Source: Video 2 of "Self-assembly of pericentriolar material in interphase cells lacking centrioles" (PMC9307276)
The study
The authors use human RPE1 cells to ask how pericentriolar material (PCM), the protein material that normally surrounds centrioles and nucleates and anchors microtubules, behaves in interphase when centrioles are absent. Centrioles are removed with centrinone B, an inhibitor of the kinase PLK4.

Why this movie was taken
It tests how PCM organisation depends on microtubules. The cell is a living, centrinone-treated AKAP450/CAMSAP2 double knockout RPE1 cell. It lacks AKAP450, which attaches PCM and microtubules to the Golgi, and CAMSAP2, which stabilises free microtubule minus ends. Green is stably expressed GFP-CDK5RAP2, a PCM protein; red is microtubules, labelled overnight with 100 nM SiR-tubulin. Single merged panel. The cell was imaged for about 3.5 min (100 frames, 2 s interval) before 10 µM nocodazole, a microtubule-depolymerising drug, was added; the on-screen text then reads "add Nocodazole". The printed clock is min:s, from 00:00 to 33:20. Scale bar 5 µm.

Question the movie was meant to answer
How do the distribution and motion of the GFP-CDK5RAP2 signal, and the microtubule signal, compare before and during nocodazole treatment?

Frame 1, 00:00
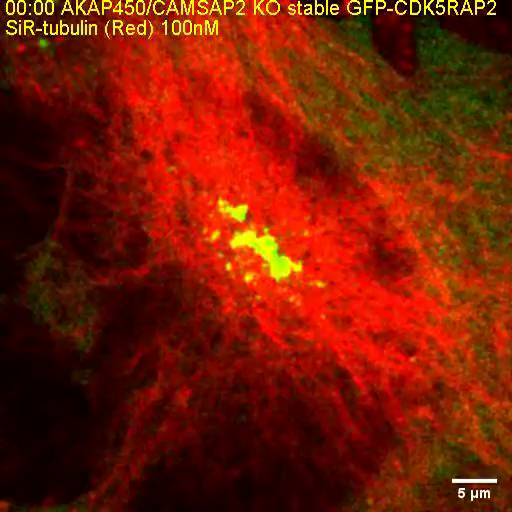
This RPE1 cell has to organise its microtubules without the usual hardware. Normally centrioles recruit PCM, in which CDK5RAP2 and pericentrin help hold and activate γ-tubulin ring complexes, so microtubules grow outward from one focus. Centrinone blocks PLK4, so centrioles are not duplicated and are diluted out over successive divisions. Losing AKAP450 removes the Golgi anchor for PCM, and losing CAMSAP2 removes stabilisation of free minus ends. What remains is PCM's own cohesion plus microtubules and their motors. In other work, dynein carries PCM components toward minus ends, so PCM and microtubules may gather each other. Nocodazole will test whether the assembly needs that network.

Before the drug, CDK5RAP2 is already concentrated in the cell's central region, as an irregular, elongated cluster nearly 10 µm long with a separate smaller piece beside it and submicrometre particles scattered within a few micrometres. PCM can therefore accumulate here without centrioles or Golgi attachment. The particles could be arriving, leaving or merely resting; one frame cannot tell. SiR-tubulin shows a dense microtubule network surrounding the cluster, with filaments extending toward the periphery, but it is too crowded to show whether they are anchored at the PCM.

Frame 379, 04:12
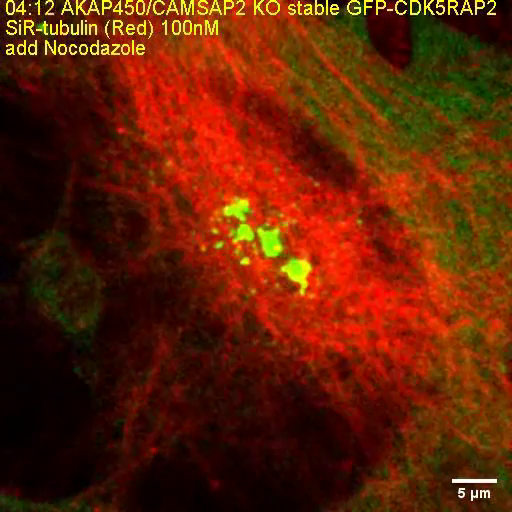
Before the drug, the PCM behaves as a cohesive but remodelling assembly. Over the first 3.5 min its lobes shift and change shape, and the piece that began apart moves up against the main cluster, so that by 03:28 they form a nearly continuous chain. Small CDK5RAP2 particles around it move both toward and away from the cluster, with no net inward drift. The particles alone therefore do not reveal gathering, although dynein drawing lobes together along microtubules could still hold the chain.

Within about 40 s of nocodazole addition, the chain has come apart into four main pieces separated by gaps of up to roughly 1 µm. SiR-tubulin falls by about a fifth in that time, including over the PCM, and peripheral filaments thin out, although many microtubules remain. Probably the most dynamic ones went first, loosening links between lobes or leaving pulling forces unbalanced. Each piece stays compact, suggesting stronger cohesion within pieces than between them. Before the drug SiR-tubulin declined only about 2% per minute, so bleaching explains little of the loss. Lobes also separated partially before the drug, so the split itself may not be a drug effect.

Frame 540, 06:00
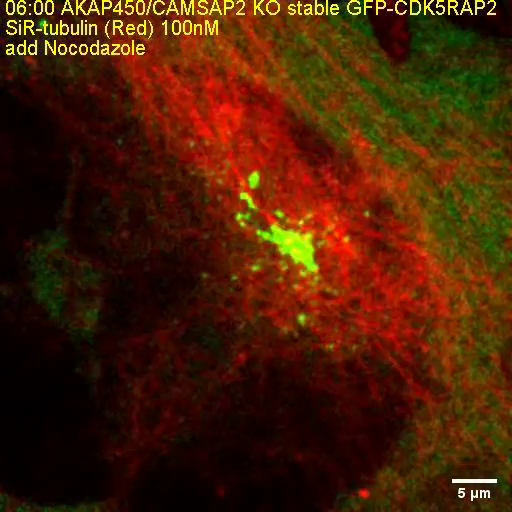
The PCM first pulls itself back together, then begins shedding small pieces, while the microtubule network around it thins. By 04:48 the separated CDK5RAP2 lobes have rejoined into one nearly continuous body, so the earlier split was reversible and should not be read as nocodazole dissolving links between lobes. Surviving microtubules and dynein could still have drawn them together, with PCM cohesion then holding the contact.

From about 05:04 one end fragments. By 06:00 a main cluster nearly 8 µm long remains, but a broken string of smaller pieces reaches about 5 µm from it, and particles lie scattered around, one a similar distance away on the other side. SiR-tubulin keeps falling, leaving a sparser mesh with some individual filaments now visible. Probably fewer tracks mean weaker gathering, while residual microtubules still tug on the PCM; the aligned fragments fit this but do not prove it. The core's persistence shows that its cohesion tolerates substantial microtubule loss so far.

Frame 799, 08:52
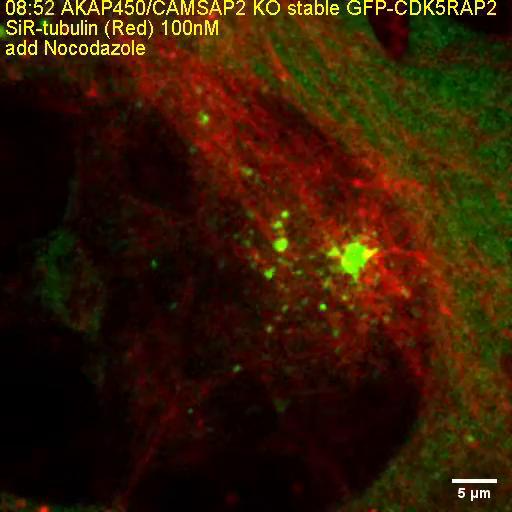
The PCM splits and re-fuses repeatedly while scattering small pieces, so partial microtubule loss has not stopped its transport. The CDK5RAP2 cluster parts into two lobes by about 06:36, a thin strand bridges them within seconds, and they lie together again by 07:08. They then separate, and at 07:24 two large pieces are more than 9 µm apart; these same pieces close up and join by about 08:08. By 08:52 the elongated core has become a compact body 3-4 µm across, displaced roughly 7 µm toward the rim of the large dark area, while nearby cell landmarks barely move. Meanwhile small particles spread widely, some to more than 20 µm away.

SiR-tubulin has dropped to less than half its starting level, yet within 4 µm of the compact body it stays about twice as dense as at 12-16 µm. Directed displacement and re-fusion are hard to explain by diffusion; probably dynein pulls PCM along these surviving microtubules toward their minus ends, with PCM cohesion sealing contacts. Cortical pulling or actin-driven flow could also contribute. My earlier "weaker gathering" was too simple: large pieces still gather, while many small ones probably lose their tracks.

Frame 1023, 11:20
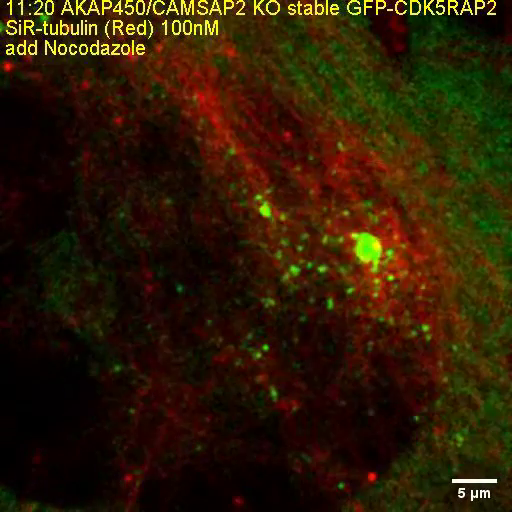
The PCM settles into one compact core amid a halo of dispersed particles, and the microtubules that survive are densest around it. The CDK5RAP2 core stays 3-4 µm across, stretches to about 5 µm near 10:40, then becomes more compact again, ending only about 2 µm from where it was at 08:52. A satellite group of particles 8-12 µm away keeps rearranging, sometimes in short rows, yet does not merge with the core.

SiR-tubulin hardly falls overall in this interval. Close to the core it holds steady until about 10:40 while the surroundings dim, so the core sits in a microtubule-rich patch 2-2.6 times denser than cytoplasm 12-16 µm away. Filaments remain visible beside it, and a bundle along one side of the cell carries a row of particles around 11:00. Nucleation or anchoring by PCM could maintain this patch, or the core could have been drawn to where microtubules persist. The satellites' failure to merge therefore probably reflects how the remaining tracks are arranged or connected, rather than their complete absence. Small particles appear more widespread at 11:20, but a focus shift, suggested by the blurred cell landmarks, could explain part of that.

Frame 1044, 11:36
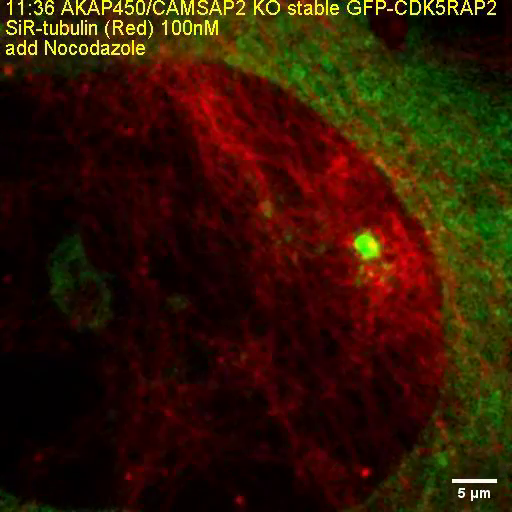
The PCM probably changed little in these 16 s. The optical plane moved through the cell, so the frames show different depths. The CDK5RAP2 core stays in place and is visible at every depth, whereas its satellites vanish at 11:28, partly return beside it at 11:32 and fade again by 11:36. The core therefore seems thick or bright enough to show through several planes, while most small particles lie in a thinner layer. Their loss from view is not evidence of dispersal or capture, and the core's smoother outline is not evidence of rounding.

At 11:36, SiR-tubulin shows a filamentous mesh across the cell and around the core, so many microtubules survive about 8 min of nocodazole. Overnight SiR-tubulin, whose tubulin-binding part is the taxane docetaxel [PMC5762308], probably helps to protect them. The sharply bounded dark area, with nucleolus-like bodies inside, is probably this cell's own nucleus, unusually large at more than 40 µm. The PCM then lies over or against the nuclear surface, and the brighter surround is cytoplasm.

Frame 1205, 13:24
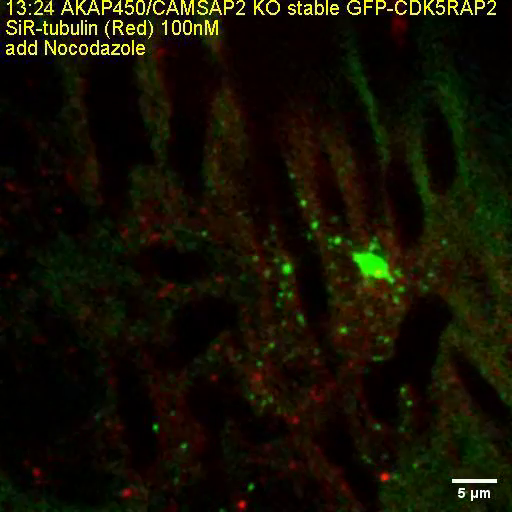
The PCM core holds together and the satellites stay uncollected, while the microtubules around them thin and the cytoplasm opens into gaps. By 11:52 many CDK5RAP2 particles are back in view, supporting the earlier reading that a depth change had hidden them. The nuclear outline then disappears between about 12:00 and 12:24, so the plane shifts again while filaments fade, and that part of the loss cannot be read as depolymerisation. SiR-tubulin nevertheless keeps falling by about a third from 12:28 to 13:24, with the layout of the cytoplasm recognisable throughout, so microtubules are probably still being lost. What remains is densest beside the core.

The core moves only about 2 µm from its 11:36 position. It stays compact until about 13:04, then stretches to 4-5 µm with pointed ends; a particle group about 10 µm away rearranges without merging. Residual short microtubules or cytoplasmic strain could stretch it.

Elongated dark gaps appear as the plane shifts, then widen individually, their total area more than doubling between 12:24 and 13:24. Such growth fits real deformation. In breast cancer cells, nocodazole releases GEF-H1 and activates RhoA-driven contraction [PMC7399486], which could cause this; a plane drifting toward the cell base is an alternative.

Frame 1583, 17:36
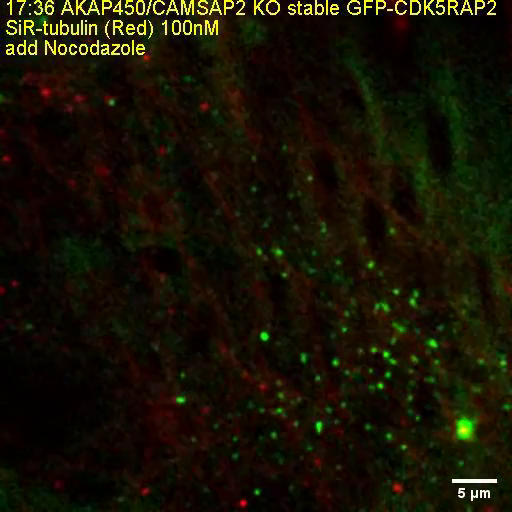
The PCM core makes a long run across the cell, leaving most of its satellites behind. The compact CDK5RAP2 body travels about 21 µm in 4 min, fastest at 14:04-14:48 (roughly 8 µm in 44 s). Dozens of surrounding particles and tubulin spots show no net drift then, so neither whole-cell movement nor widespread flow carries it; only objects within about 10 µm creep the same way. As the run speeds up, the core leaves a trail of small particles at 14:04-14:20 and its visible area roughly halves, so it sheds material, although it later regains some area and focus may contribute.

The microtubule-rich patch around the core fades during the run, leaving faint, diffuse SiR-tubulin and a few weak streaks. A tubulin-positive spot mostly sits about 1 µm ahead of the core's centre, at the start and again through most of 14:50-17:30, but is behind or absent during part of the fastest phase. A leading spot is what pulling on a few surviving microtubules, probably by dynein, would produce.

Dark gaps keep widening until about 14:30, then close, and the one in the core's path shrinks as the core moves past it. Local cytoplasmic strain or contraction peaking then could therefore help push the core. By 17:36 it is about 2-3 µm wide, and dozens of particles spread over more than 20 µm.

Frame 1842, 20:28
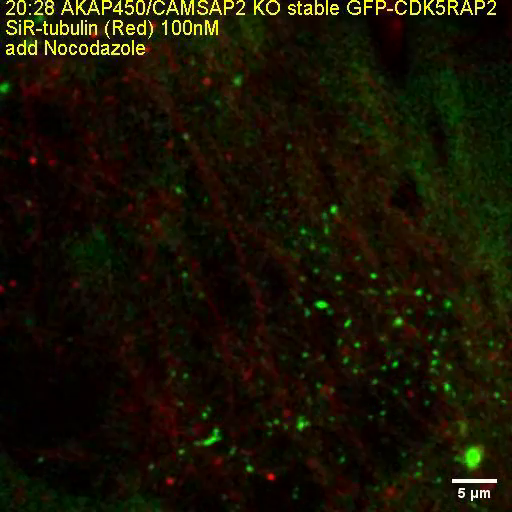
The PCM core has ended its long run, and the satellites are now clustering locally rather than returning to it. The CDK5RAP2 core creeps about 3 µm further by 19:28, then stays almost still through 20:28. It is lumpy at 18:04 but soon compact again at about 2 µm, consistent with internal cohesion. The tubulin spot persists in nearly every frame but now overlies the core's centre instead of leading it. The stall therefore does not require loss of attached microtubules; a balance of pulling forces, or reaching a barrier or the end of a track, would also stop it.

Dozens of satellites remain scattered. Some form short rows, one lasting from about 18:44 to 20:08, and some appear as rods 2-3 µm long, including one near the core at 19:28. Probably particles meet on short surviving tracks and stick, though no filament is resolved beneath them.

Several long, faint SiR-tubulin filaments cross the cytoplasm at 20:28, so a resistant minority survives about 17 min of drug. The dark gaps have mostly gone, which argues against sustained contraction unless the plane shifted.

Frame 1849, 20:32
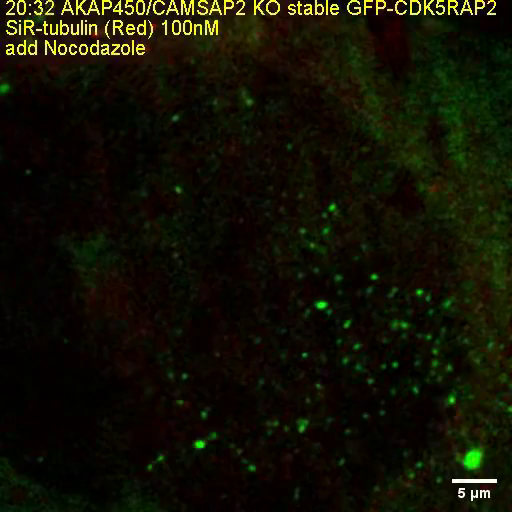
The PCM probably changed little in these 4 s. The CDK5RAP2 core stays put, and most satellites keep their positions while some dim out of view, so neither gathering nor dispersal advances measurably. One local exception is the rod about 30 µm from the core, which now appears as a compact body with a smaller particle beside it, and a short pair lies about 5 µm further along roughly the same line. The rod may therefore have been loosely joined particles that separated, though a tilted aggregate viewed at another depth could look similar.

The long SiR-tubulin filaments and the scattered tubulin-positive spots disappear together, and diffuse CDK5RAP2 signal also drops. Such an abrupt, cell-wide loss more likely reflects a change of plane or detection than the resistant microtubules collapsing at once. Many particles nevertheless remain sharp, so sharp PCM is no guarantee that the same microtubule layer is being viewed.

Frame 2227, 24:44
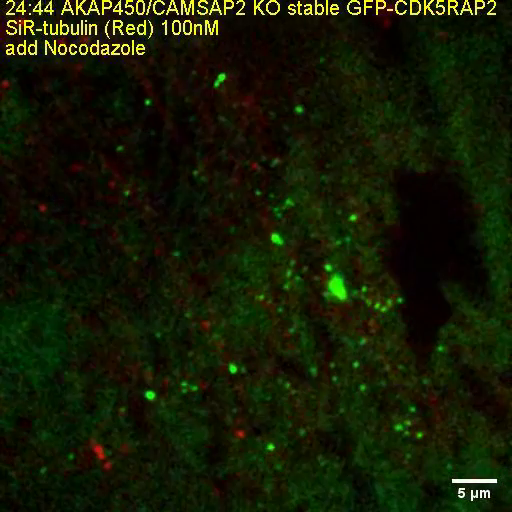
The PCM core starts moving again, now back into its satellites, as a large gap opens in the cytoplasm ahead of it. After lying almost still until about 21:12, the CDK5RAP2 core covers roughly 7 µm by 21:56, then continues more slowly, totalling about 24 µm by 24:44, so the 20:28 "end" was only a pause. The gap opens between about 20:56 and 22:24, just before and during the fastest phase, then stays beside the core's path.

Much of the surrounding cytoplasm moves the same way: particles and tubulin-positive spots within 20 µm drift at about 2-3 µm per minute. The core moves at about 10, later about 6, µm per minute, so shared drift supplies only about a quarter to two fifths of its speed. Actomyosin contraction or cytoplasmic flow probably carries the region, with extra local force on the core. Unlike the outward run, no tubulin spot consistently leads it, so towing by residual microtubules is less supported here, although long, faint filaments persist through 24:00 and are barely resolved at 24:44.

The core becomes teardrop-shaped yet stays intact. Elsewhere, two touching particles at 23:20 appear as one larger body by 24:44, consistent with sticking. The number of visible satellites is similar at the start and end, so capture by the core is not evident.

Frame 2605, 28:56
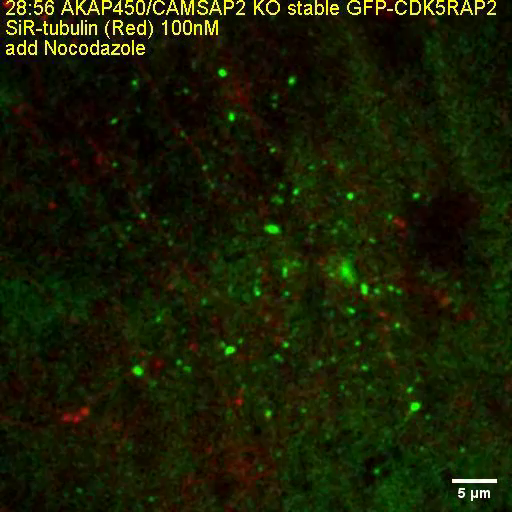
The PCM core has stopped travelling independently, while small particles still join and separate locally. The CDK5RAP2 core shifts only about 2 µm, mostly before 26:48, in the same direction as many surrounding particles and tubulin-positive spots, so slow cytoplasmic flow or whole-cell drift explains much of it. A loose group about 15 µm away draws together from about 24:50, becomes one compact body by about 25:50 and stays that way to 28:56, the clearest evidence yet of PCM cohesion. Particles beside the core also draw closer without joining it. Conversely, a touching pair elsewhere separates to about 5 µm, one member moving against the shared drift, so contact is not always stable.

Faint SiR-tubulin filaments persist; from about 26:48 to 28:20 one appears to run from near the core toward the newly joined body. It becomes visible only after the group has joined, so it cannot be shown to have gathered those particles. Residual tracks could still move or align particles, probably through dynein.

The large dark gap fills from one end, then fades, consistent with relaxation or respreading after contraction. The core's late dimming suggests a plane change contributes, so it need not mean PCM loss.

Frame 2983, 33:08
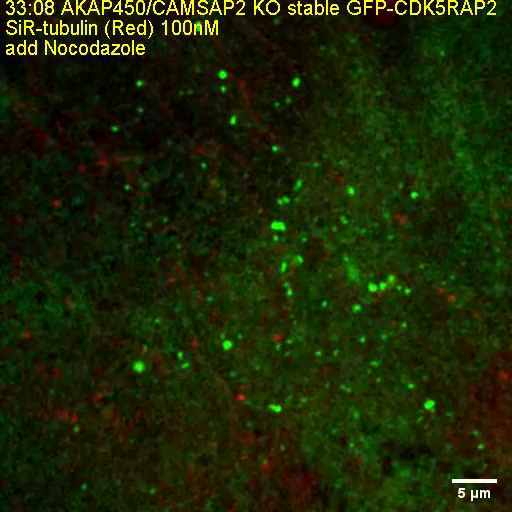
The PCM has reached a nearly static, scattered state: after about 29 min of nocodazole, particles mostly jostle in place. The CDK5RAP2 core and other large bodies shift less than about 2 µm in 4 min, so neither motor-driven runs nor strong cytoplasmic flow are evident now. Beside the core, a short row of particles rearranges; its nearest member touches or overlaps the core's edge around 30:20-31:44, then lies apart again by 33:08. Contact alone is therefore not enough for merging, unless they were at different depths. Several separate bodies nevertheless stay compact, consistent with internal cohesion.

The core fades to a diffuse haze while neighbouring particles remain sharp. It may simply lie in another plane, but slow loss of material cannot be excluded.

SiR-tubulin is mostly diffuse or in spots, with a few faint filaments still visible. Probably these resistant microtubules are too few, or too poorly connected to the particles, for dynein to gather the PCM into one focus. The remaining dark gap beside the core fills in, fitting respreading or a plane change.

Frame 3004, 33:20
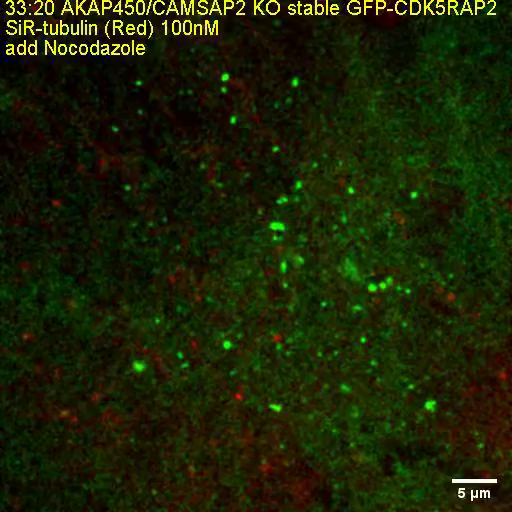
The PCM does not reorganise measurably in these last 12 s: the CDK5RAP2 bodies hold their positions to within a fraction of a micrometre, and the short row beside the hazy core neither joins it nor breaks up. The faint SiR-tubulin filaments seen at 33:08 are barely resolved now, but a slight plane change or low signal explains that better than sudden depolymerisation.

Across the movie, PCM goes from one lobed cluster within a dense microtubule network to dozens of separate, mostly slow-moving bodies with few filaments left. Without centrioles, AKAP450 or CAMSAP2, a single focus therefore seems to depend on microtubules, probably because dynein uses them to gather PCM, while cohesion keeps individual bodies compact. The core's long runs under nocodazole show that mobility outlasted most of the network, through residual microtubules, cytoplasmic flow or both. One cell without a washout or vehicle control cannot separate these, nor exclude time-dependent changes.

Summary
Without centrioles, AKAP450 or CAMSAP2, this cell still holds its PCM in one place, probably because dynein draws PCM together along microtubules while cohesion holds each body compact. Before nocodazole (00:00 to about 03:30), CDK5RAP2 forms a lobed central cluster nearly 10 µm long, remodelling within a dense microtubule network. The lobes separate shortly after drug addition but rejoin by 04:48, and large pieces split and re-fuse again until about 08:08 as SiR-tubulin falls by more than half. By 08:52 a compact core 3-4 µm across sits in a patch of surviving microtubules, which stays about twice as dense as the surroundings through 11:20, while small particles scatter. Filaments thin by 13:24, partly through a change of plane. The core then runs about 21 µm by 17:36, shedding particles, while surrounding particles show no matching drift. After a pause it travels about 24 µm back by 24:44, when nearby cytoplasm moves the same way more slowly. From 28:56 to 33:20 the dispersed bodies mostly hold position, the core fades to a haze, and only a few faint filaments are detected.

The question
The movie answers this partly. Before the drug, CDK5RAP2 is one lobed cluster with nearby particles, shifting over a few micrometres within a dense microtubule network (00:00-03:28). During nocodazole, SiR-tubulin falls strongly and PCM becomes a core plus dozens of particles spread over more than 20 µm (08:52, 17:36), then scattered, nearly static bodies (33:20). Motion does not simply stop: the core makes long runs before the late standstill. The early tubulin loss is much faster than bleaching before the drug. The loss of a single focus is clear. Its cause is less certain, because focus shifts, the stabilising effect of SiR-tubulin, and a single cell without vehicle control or washout limit the comparison. In the study's AKAP450-knockout cell that keeps CAMSAP2, tracked PCM bodies moved little more than 1 µm late in nocodazole, so long runs are not an inevitable drug effect.

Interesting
1. The core runs about 21 µm out (13:24-17:36) and 24 µm back (20:28-24:44) after most microtubules are gone, and the two runs differ. Outward, surrounding particles show no net drift and a tubulin spot mostly leads the core, favouring residual microtubules with dynein. On the return, no spot leads and shared drift gives about a quarter to two fifths of its speed, favouring contractile flow plus local force. Dark gaps open around the fastest phase of both. The movements are certain, the causes are not. Test: inhibit dynein or ROCK/myosin II during nocodazole, with F-actin labelled.

2. Particles join and separate: a loose group becomes one compact body by about 25:50, while a touching pair elsewhere parts by 28:56. PCM bodies may stick with variable strength. I am moderately sure, since depth could mimic contact. Test: volumetric imaging, two-colour PCM labelling to follow mixing, and FRAP.

3. Microtubules persist longest near the core: at 08:52-11:20 they are about twice as dense beside it as 12-16 µm away, and some filaments outlast 20 min of drug. PCM may nucleate or anchor them, or may have been drawn to a stable patch. I am fairly sure of the enrichment, but not of its cause; overnight SiR-tubulin may protect them. Test: repeat with tagged tubulin, stain acetylated tubulin, and follow regrowth after cold plus nocodazole and washout.

